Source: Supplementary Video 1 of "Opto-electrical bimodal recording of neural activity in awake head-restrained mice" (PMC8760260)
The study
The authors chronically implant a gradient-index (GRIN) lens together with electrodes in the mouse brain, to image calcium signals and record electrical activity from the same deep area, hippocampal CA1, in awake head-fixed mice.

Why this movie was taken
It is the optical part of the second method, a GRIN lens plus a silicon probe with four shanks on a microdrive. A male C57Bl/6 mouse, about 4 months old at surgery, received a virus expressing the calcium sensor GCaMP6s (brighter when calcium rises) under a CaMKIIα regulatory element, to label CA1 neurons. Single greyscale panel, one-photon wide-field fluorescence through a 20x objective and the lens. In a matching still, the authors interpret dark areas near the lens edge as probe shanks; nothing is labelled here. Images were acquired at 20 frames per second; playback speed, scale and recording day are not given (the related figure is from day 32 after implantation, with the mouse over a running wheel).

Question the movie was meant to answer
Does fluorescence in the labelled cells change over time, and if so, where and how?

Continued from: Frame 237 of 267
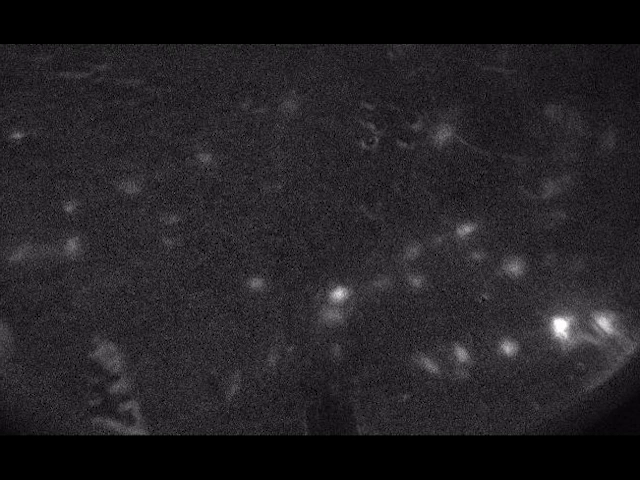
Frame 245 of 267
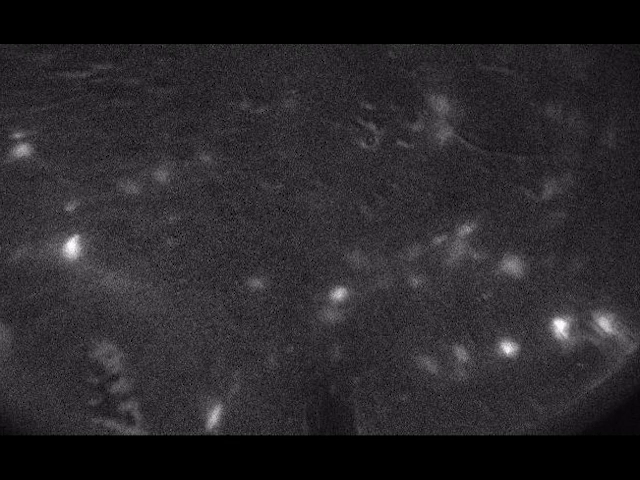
CA1 now recruits a new, widely spread set of neurons, in two closely spaced steps, as the lens-edge burst stops growing. On the opposite lateral side, a cell that last fired near frame 89 and had faded from view returns at frames 240 to 241. A fainter one closer to mid-field follows, while an elongated cell brightens between there and the notch. By frame 244 a dim neuron on that side turns abruptly into one of the brightest in the field, most likely through a strong burst; it is the neuron that climbed steeply at frame 196. A diffuse cell on the far side and a patch in the dense cluster join. The compact cell near the edge burst, which rose with that neuron at frame 196, climbs again with it now, so shared input may favour this pair.

Onsets span about 0.25 second at the acquisition rate, so a shared volley is plausible, with the ripple question still open. The outer edge signal fades, which argues against brighter excitation; the inner one is too near the display ceiling to judge.

A broad oblique band appears with the bright soma, on the side away from the elongated patch, which is itself fading. The same band appeared with the same soma at frames 197 to 201, which favours this cell's dendrite, though its width also suits active neuropil or out-of-focus glow.

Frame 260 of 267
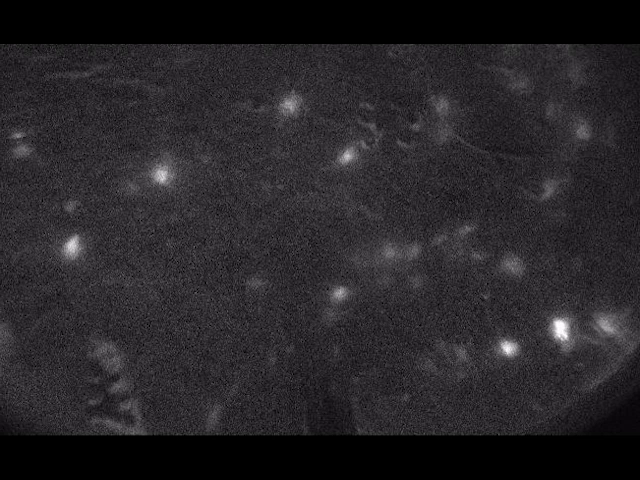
CA1 extends the recruitment of frame 245 with further staggered steps, so the single volley I suggested there now looks like only its opening. On the side of the newly bright soma, a faint neuron climbs from about frame 247 to a peak near 253. The far-side cell that was bright near frame 98 follows, visible by frame 250 and brightest around 253 to 255. It and the lateral cell that opened this recruitment were both active in the episode around frames 89 to 98, so part of that group is active again. Another neuron, not seen firing before, emerges between it and mid-field by frame 255 and is still rising near 260, as is one near the opposite lateral edge. Beside the dense cluster, diffuse glow at frames 255 to 257 resolves into two probable somata, and the inner lens-edge neuron rebrightens, probably by firing again.

Onsets now span about a second at the acquisition rate, favouring repeated volleys or sustained drive with cell-specific bursting. Most earlier participants fade, arguing against brighter excitation.

The broad oblique band falls to about half by frame 255 and is mostly gone by 260, while the nearby soma stays bright, consistent with faster calcium removal from dendrites or neuropil, though its owner remains unproven.

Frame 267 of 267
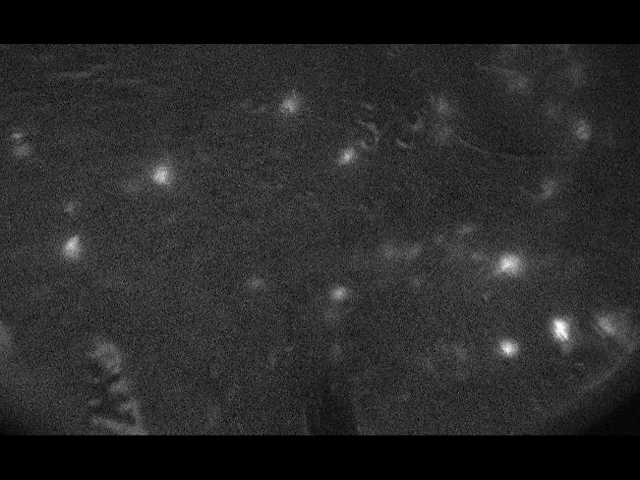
A single CA1 neuron, between mid-field and the bright lens-edge cells, begins a new calcium rise while the rest of the recruitment decays. The spot it lights is already visible as a dim, diffuse soma left from the recruitment at frames 189 to 201. It barely changes through frame 262, starts up by about 263 to 265, and then climbs steeply until the movie ends, before any clear peak. At the acquisition rate that is about 0.2 second, so a fresh spike burst is likely, with calcium adding to whatever signal remained. The new glow is centred slightly to one side of the older soma, so an overlapping neighbour, rather than the same cell, could be firing. Its lens-edge neighbours hold or dim and no distant cell clearly joins, which argues against brighter excitation and against another volley. The event could reflect input or excitability particular to this cell, or a weak shared input that left other labelled cells below detection.

Diffuse signals elsewhere, including patches near the lens edge, fade while compact somata persist, in line with earlier episodes. Over the whole movie, calcium changes in individual cells and in shifting, partly coordinated groups; linking those groups to ripples still requires the electrical recording.

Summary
CA1 neurons, probably mostly pyramidal, receive excitatory input, fire and admit calcium; GCaMP6s brightens quickly, then fades over a second or more as calcium is cleared and the sensor unbinds. At the acquisition rate the movie lasts about 13 s; playback timing is unconfirmed. Early on, scattered cells decay while single neurons rise (frames 1–20, to 1 s). A subset then activates almost together (frame 30, 1.5 s), followed by smaller groups (frames 44–64, 2.2–3.2 s). A wide, staggered recruitment runs through frames 84–110 (4.2–5.5 s), and a tighter one through 139–144 (about 7 s). The longest unfolds in steps over frames 184–209 (9.2–10.5 s), followed by local bursts at the notch tip (213–219) and lens edge (224–237). Another staggered set rises over frames 240–260 (12–13 s), and a single neuron is climbing at the end. Many cells take part more than once; one beside the notch fires strongly at frames 20, 116 and 213, and weakly at 166. Between episodes, signals mainly decay. Shared excitatory drive probably recruits these changing groups, but its source is unseen.

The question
Yes: fluorescence changes over time, in discrete cell bodies across the field and in nearby diffuse bands. Somata typically brighten over a few frames and fall by half in about 15 to 45, most often 20 to 30 (1–1.5 s). Individual changes are clear at frames 20 and 267; grouped ones at 30, 48, 94, 144 and 189–209. Neighbouring cells at fixed positions often change in opposite directions, and fixed bright structures stay nearly level, so movement or illumination cannot explain most events. The movie answers "whether" and "where" clearly, and "how" only partly. Calcium entry during spiking is the likely cause, but spikes, firing order, cell identity and links to ripples or behaviour cannot be read from the images. Wide-field blur leaves the diffuse signals uncertain, and the brightest lens-edge cell reaches the display ceiling from about frame 231.

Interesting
First, neurons reappear with changing partners. Several that are bright at frame 1 are dim or undetected at 173 and bright again at 215. Two cells active together around frames 89–98 return at 240–254, and another pair rises together at 196 and again at 244. This could be partial reactivation of cell assemblies. The repeats are well supported, but whether they exceed chance is not, with so few episodes. Longer recordings, with co-activity compared against shuffled event times, would test it.

Second, three recruitments spread their onsets over about a second (84–110, 184–209, 240–260). This may reflect clustered ripples or sustained drive during running; synchronous CA1 groups are also reported outside ripples recorded in the opposite hemisphere, locked to theta (PMC12517686). The staggering is fairly certain; the cause is a guess. Aligning onsets with the probe's field potential and wheel speed would separate them.

Third, haze and bands repeatedly fade before somata, suggesting faster clearance from dendrites or neuropil. One band returns with the same notch-side soma at frames 48, 147 and 217 and halves in about 10 frames, against more than 40 for that soma. Confidence that it is this cell's dendrite is moderate: the patch at its end also lights with other neurons, and one diffuse soma fades almost as fast as the band. Two-photon imaging with sparse labelling, or soma-targeted GCaMP, would show how much is dendritic.

